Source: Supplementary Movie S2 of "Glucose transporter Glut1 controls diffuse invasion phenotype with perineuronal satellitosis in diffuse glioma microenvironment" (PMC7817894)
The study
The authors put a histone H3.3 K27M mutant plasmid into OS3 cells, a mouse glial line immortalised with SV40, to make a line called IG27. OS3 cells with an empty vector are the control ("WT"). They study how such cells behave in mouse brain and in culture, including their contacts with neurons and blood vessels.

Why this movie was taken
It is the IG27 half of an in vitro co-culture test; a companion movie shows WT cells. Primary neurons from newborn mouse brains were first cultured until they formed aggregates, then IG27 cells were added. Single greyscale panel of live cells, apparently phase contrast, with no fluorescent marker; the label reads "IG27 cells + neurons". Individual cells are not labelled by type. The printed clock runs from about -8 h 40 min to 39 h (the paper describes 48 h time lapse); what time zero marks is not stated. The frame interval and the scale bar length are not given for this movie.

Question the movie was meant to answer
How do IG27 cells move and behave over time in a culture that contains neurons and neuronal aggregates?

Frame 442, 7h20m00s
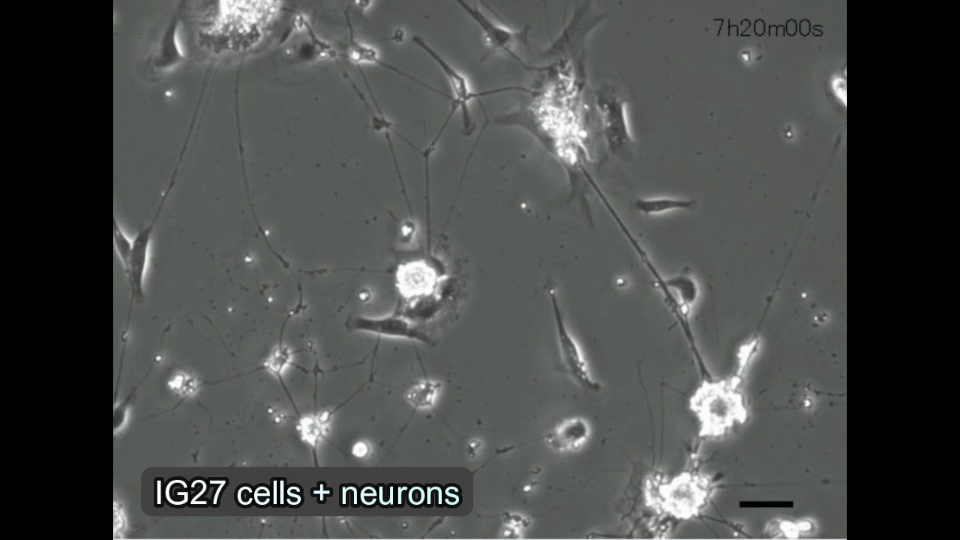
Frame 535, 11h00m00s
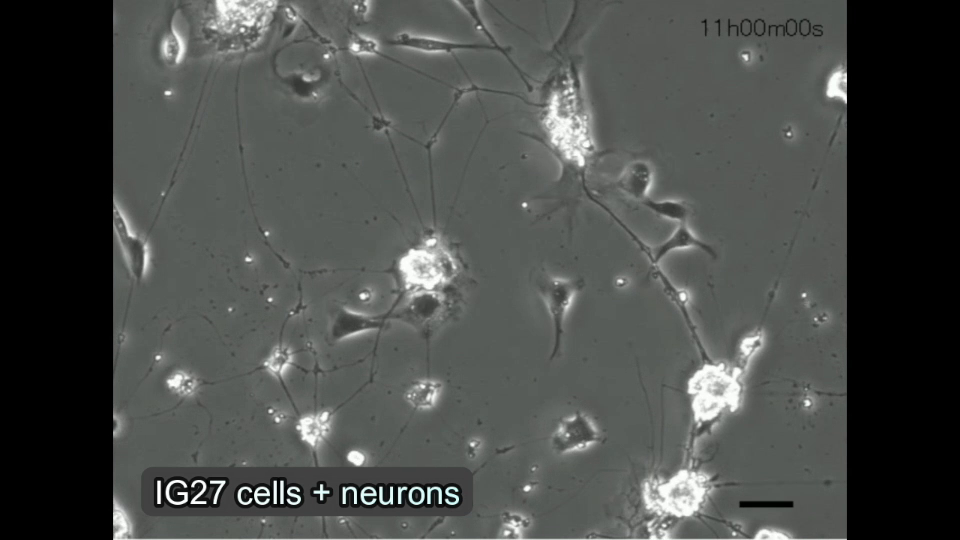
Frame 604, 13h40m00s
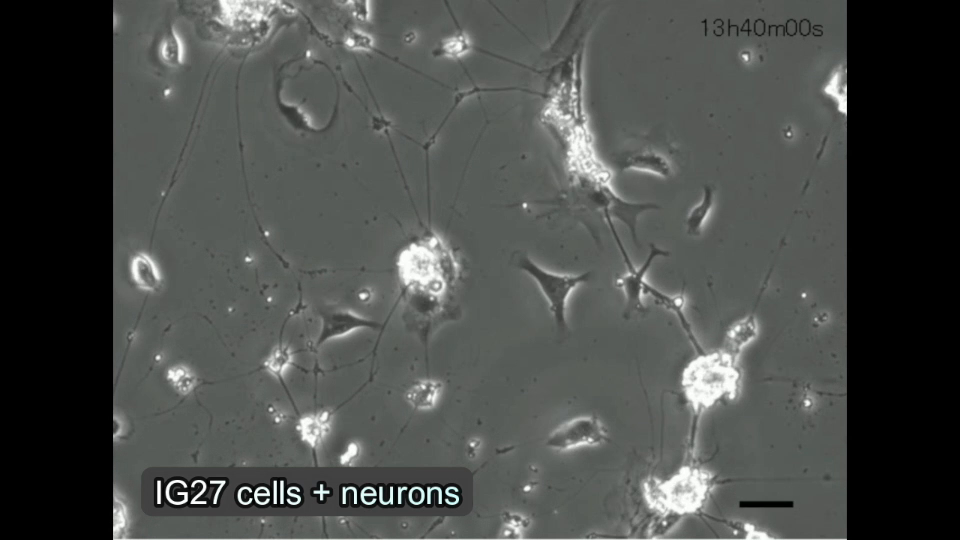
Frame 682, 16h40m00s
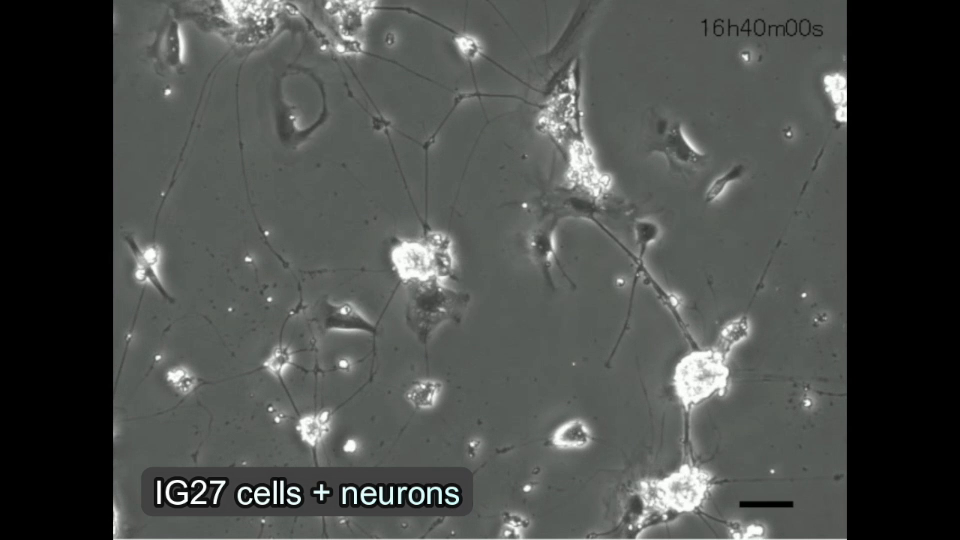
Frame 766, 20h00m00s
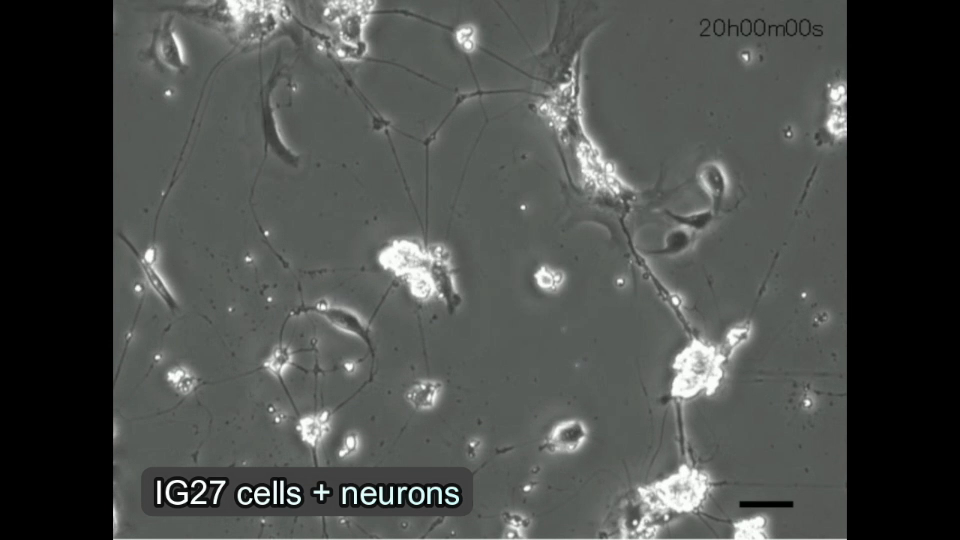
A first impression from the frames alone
One cell opens into a ring wider than an aggregate, stays closed for hours, then recoils. A clear patch beside the cell body grows from about 8h40 until a thin dark rim encloses bare-looking substrate, reaches its widest near 16h, then the far rim folds back by 16h40-17h. Around 11h40 the opening looks lobed or partly divided, as if two holes were merging or a strand crossed it. Dewetting-type tunnels are known in endothelial cells but normally close; a hole that expands for about 7 h suggests failed closure, or two arms that met end to end.

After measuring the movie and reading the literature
One brain tumour cell becomes ring, then collapses
One migrating mouse glioma-model cell came to surround two openings that merged into a hole larger than a nearby nerve-cell clump, stayed a ring for about four to five hours, then pulled the far side back to its body and survived.

What cannot be settled comes first: this is one event in one of five tracked IG27 cells, imaged every 20 min without a membrane marker, and how the ring closed is not resolved.

The event itself is real. A thinly spread cell beside the upper-left aggregate shows a clear opening next to its nucleus at 8h40-9h. A second lobe appears at about 11h, and the septum between the two breaks by 13h. The joined hole grows to about 4,700 pixels, twice the area of the complete aggregate nearby, and holds that size from 14h20 to 16h20. In 14h20-16h40, 97-100% of the rim is dark, against at most 88% for random placements; by direction the rim is dark all round from about 12h. The lumen matches bare dish. The right rim then moves 17 and 46 pixels in two successive 20-min steps, still continuous after the first, and folds against the body. The cell survives as a crescent.

Two origins remain. A septum that thins and breaks, and an opening beside the nucleus, suggest perforation of a spread cell. Against that, the side facing the neurite bundle has no dark rim until 11h40, and darkness spreads from the south through southeast to east within an hour, as an arm growing round would do. I put perforation at about 48% and arms meeting at about 37%. Two tests for a lamella facing outward round the ring did not support it; only faint ridges in stretched images do. A pre-existing neurite loop is excluded as the ring itself, though a neurite may have bounded the early opening. 'Failed closure' is untested.

The authors tracked this cell as IG27 cell 2 in Movie S3 through the ring stage, but neither the text nor Figure 2 mentions the shape. The Figure S5 picture could not be opened. No ring was seen in sampled frames of the WT movie or Movie S4, which says nothing about the mutation.

The nearest opened work is on endothelial tunnels under RhoA inhibition, about 10 um in radius and closed by inward lamellipodia (wider without caveolin-1). What remains new is one glial example with no stated toxin, lasting hours and ending by one-sided retraction. Membrane and F-actin labels at one-minute intervals, with counts in both lines with and without neurons, would decide.

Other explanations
1. One cell wraps round the neurite bead or open space and its arms meet, with or without self-fusion: about 37%. For: late, directional appearance of the east rim; dark arm along the lower edge at 9h20. Against: no arm tips seen meeting; two lobes and a breaking septum need an extra step. Not excluded at 20 min sampling.
2. Two cells form the rim: about 9%. For: a dark spindle cell's lamella borders the first opening above. Against: after 13h the ring stands apart from it; one nucleus-like body; all material ends in one crescent cell; authors track one cell.
3. Phase-clear vacuole or bubble: about 4%. For: very bright early opening. Against: later lumen matches bare dish and keeps static specks.
4. Pre-existing neurite loop: about 1%. None before 8h40 or after 17h20; rim grows and recoils. A neurite may still have bounded the early opening.
5. Optical or splice artefact: under 1%. Over 20 successive images, also in S3.

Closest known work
Nearest opened: PMC5490010 (passages). Tunnels through single endothelial cells when RhoA signalling is inhibited or cAMP raised; transient, to about 10 um radius, edged by an actin cable, closed by lamellipodia extending inward. Same if ours is perforation: expanding hole in one cell, dark edge. Differs: endothelial, toxin-induced; closure inward on a much shorter time scale.
PMC10959525 (passages): caveolin-1 loss makes these tunnels 5.4-fold wider with unchanged timing, scored in 1 h recordings.
PMC3933692 (abstract only): myosin ring round a pore in an endothelial cell crossed by a cancer cell.
Memory only, not found or opened: Sumida and Yamada on self-contact fusion, the natural precedent for rival 1.
Left as new: one example in a glial tumour-model cell with no stated toxin, growing about 5 h and ending by one-sided retraction.

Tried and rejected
Thresholded hole filling: works only when the rim is unbroken. Outer-lamella tests: frame change equivocal, texture not supportive and confounded by the crescent tail and dish specks; the earlier claim that the lamella faces outward all round is dropped. Rim-closure score before 14h: not safely above the null. Sector test: no dark east rim until 11h40, which lowers the perforation reading. Other cells: sampled by eye; small holes could be missed. Literature: 10 title/abstract searches, no toxin-free glial ring cell found, weak evidence of absence. Micrometre conversion abandoned.

